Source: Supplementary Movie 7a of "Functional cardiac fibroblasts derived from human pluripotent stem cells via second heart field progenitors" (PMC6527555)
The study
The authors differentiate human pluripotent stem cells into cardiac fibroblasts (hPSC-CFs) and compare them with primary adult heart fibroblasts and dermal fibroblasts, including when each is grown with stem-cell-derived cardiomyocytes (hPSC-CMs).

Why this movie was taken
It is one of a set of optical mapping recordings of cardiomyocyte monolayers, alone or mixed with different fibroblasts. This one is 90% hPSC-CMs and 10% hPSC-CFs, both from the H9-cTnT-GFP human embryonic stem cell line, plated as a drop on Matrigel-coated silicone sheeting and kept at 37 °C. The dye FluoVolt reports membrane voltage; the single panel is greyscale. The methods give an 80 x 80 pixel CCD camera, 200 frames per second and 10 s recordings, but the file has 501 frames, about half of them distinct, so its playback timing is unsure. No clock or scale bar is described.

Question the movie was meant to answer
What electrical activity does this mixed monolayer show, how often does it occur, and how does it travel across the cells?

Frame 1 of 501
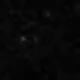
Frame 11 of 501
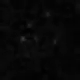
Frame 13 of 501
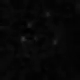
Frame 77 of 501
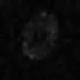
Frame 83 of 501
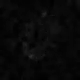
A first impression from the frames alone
Leading site moves to the near flank while the beat interval shortens and then settles. Seen: the first beat fills a central interior column early (frame 29). The third to sixth beats start as a compact patch just inside the near flank (295-301, 386, 472, with 215 strongest there). Measured in the notes: intervals of about 98, 92, 87, 87 and 86 file frames, so the quickening stops about when the origin settles. Established: the fastest coupled cell group normally captures the sheet. Inference: one group accelerated past another, through warming, dye, light or stretch. The reverse is also possible, with a global rate change favouring another site. The cause is unknown, there is one recording, and uneven playback could create part of the interval trend, though not the change of place.

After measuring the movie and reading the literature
Beat's starting point hops across heart-cell sheet
In one recording of a sheet of stem-cell-derived heart cells, the first beat starts in the middle, the second from several spots at once and the next four from one side, while the rhythm quickens by about 12%; the paper's own plot, read by eye, suggests the start point later moves back without the rhythm slowing.

What cannot be tested comes first: this is one recording, with no second film of the same mixture and no manipulation of rate, light or temperature. The cause is inference.

A sheet of coupled heart muscle cells normally follows whichever group fires first (established). In this film that group changes. Of six beats, the first spreads from the centre, the second appears almost together at three places, and the last four spread from one patch just inside the left flank. The last three maps repeat to half a frame, whereas beats 1 and 2 differ from them by about 2.5 frames. The interval at the leading edge falls from 99.4 to 88.6 frames, then holds near 87. Upstroke time and action potential duration barely change, so uneven playback is not the cause. The first reader's observation stands, with two corrections: a multifocal beat lies between the two states, and most of the quickening is one step.

The explanation is only partly secure. The flank's local interval shortened from 95.8 to 88.2 frames while the centre was late, at 101.5. This fits one group overtaking another, but it is one transition and the flank was a driven follower in beat 1. A sheet-wide change after recording began is not excluded, though neither of the two measurable comparison films shows a slow first cycle or a jump of origin; one drifts by about 3 pixels.

The paper's Fig. 10b matters most. Its 10% hPSC-CF line plot has the band shapes and spacing of row 30 of this movie, so it is evidently the same recording. It plots the quickening and the moving lead, although the passages found never mention them. It also runs twice as long: by beats 10 and 11 the band shape returns through the beat-3 form to the beat-2 form while spacing stays short. Read by eye along one line, this suggests that the origin wandered back without slowing. That counts against tying the settled rate to a settled origin.

Such wandering is known. The nearest paper opened, PMC8920264, describes pacemaker translocations in stem-cell-derived cultures, one with a transitional state. Mouse cultures change origin more after longer intervals (PMC9541716), and rat monolayers have more driving sites on silicone than on glass (PMC4452796).

Verdict: a real, ordinary pacemaker translocation (about 75%), visible but undescribed in the source figure. Whether the fibroblasts encourage it cannot be told. As inference, because activation spread varies from 9 to 14 frames with origin, line-based conduction velocity could depend on the beat chosen.

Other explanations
1. Sheet-wide rate recovery after light onset, warming, or the end of pacing, favouring the flank secondarily (may coexist; about 35% as a contributor). For: a long first cycle at the very start of the file, then a plateau. Against: no comparable slow first cycle in 2 of 2 measurable movies; Methods describe spontaneous recordings with no stated pacing beforehand; origin appears to return at unchanged rate. Not excluded.
2. Playback or compression artefact, under 3%. Against: constant rise and APD80, distinct frames, same spacing in Fig. 10b. Complication: APD80 fell only from 41.5 (beat 2) to 40.9 (beat 4) frames, less than the restitution slope I read off Fig. 10d would suggest; and Movie 6 at 200 frames/s gives about 0.86 Hz against the paper's roughly 2.2 Hz for 100% CM, so timing is not reliable across all movies.
3. Noise or threshold artefact, under 3%. Against: two thresholds agree, beats 4-6 repeat to 0.5 frame.
4. Beat 1 triggered from outside or by an ectopic input, about 7%. For: beats 1-2 have broad early areas (140 and 244 px within 2 frames against 49-66 later). Against: beat 1 is graded from a centre.
5. Mechanical feedback: untestable here; blebbistatin was in the plating medium, changed after 3 days, with 4 more days before mapping.

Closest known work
Nearest: PMC8920264 (opened in passages): pacemaker translocations between consecutive beats in 2D stem-cell-derived cardiomyocyte cultures on electrode arrays, one with a clear 'transitional state', attributed to the cells. Same: relocation through a transition, then stability. Differs: electrode arrays rather than voltage dye; no fibroblast mixing in the passages read. PMC9541716 (opened): mouse ventricular cultures; origin switches often, longer intervals go with larger origin changes (rho 0.169 in the example), explained by another region taking over when the leader slows. Same: the two longest intervals here accompany the two largest changes. Differs: species; blebbistatin broke that correlation; and the late return in Fig. 10b occurs at short intervals. PMC4452796 (opened): neonatal rat monolayers, 2.8 initiation sites on PDMS against 1.3 on glass in 30 s. Same: silicone, shifting driver. Differs: rat, calcium dye. PMC7770336 (opened): two competing pacemakers in rat and human atrium that preferentially control fast and slow rates; intact tissue. Left as new: only this one instance, dye-mapped, in a sheet with 10% stem-cell-derived cardiac fibroblasts.

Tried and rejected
Uneven playback, tested with rise time and APD as internal clocks: rejected. Threshold and smoothing dependence: beat 2 centroid is sensitive because it is multifocal; beat 6 moves about 4 px vertically under the heaviest smoothing. A general start-of-recording slowing (Movies 6, 7b): not found. Slow depolarisation before firing at centre and flank: too weak and inconsistent against baseline speckle, so no pacemaker signature was obtained. The first reader's two-state, gradual wording: corrected, since beat 2 is multifocal and the leading-edge interval drops mainly in one step. Small edge spots between beats: treated as speckle, not independently tested.

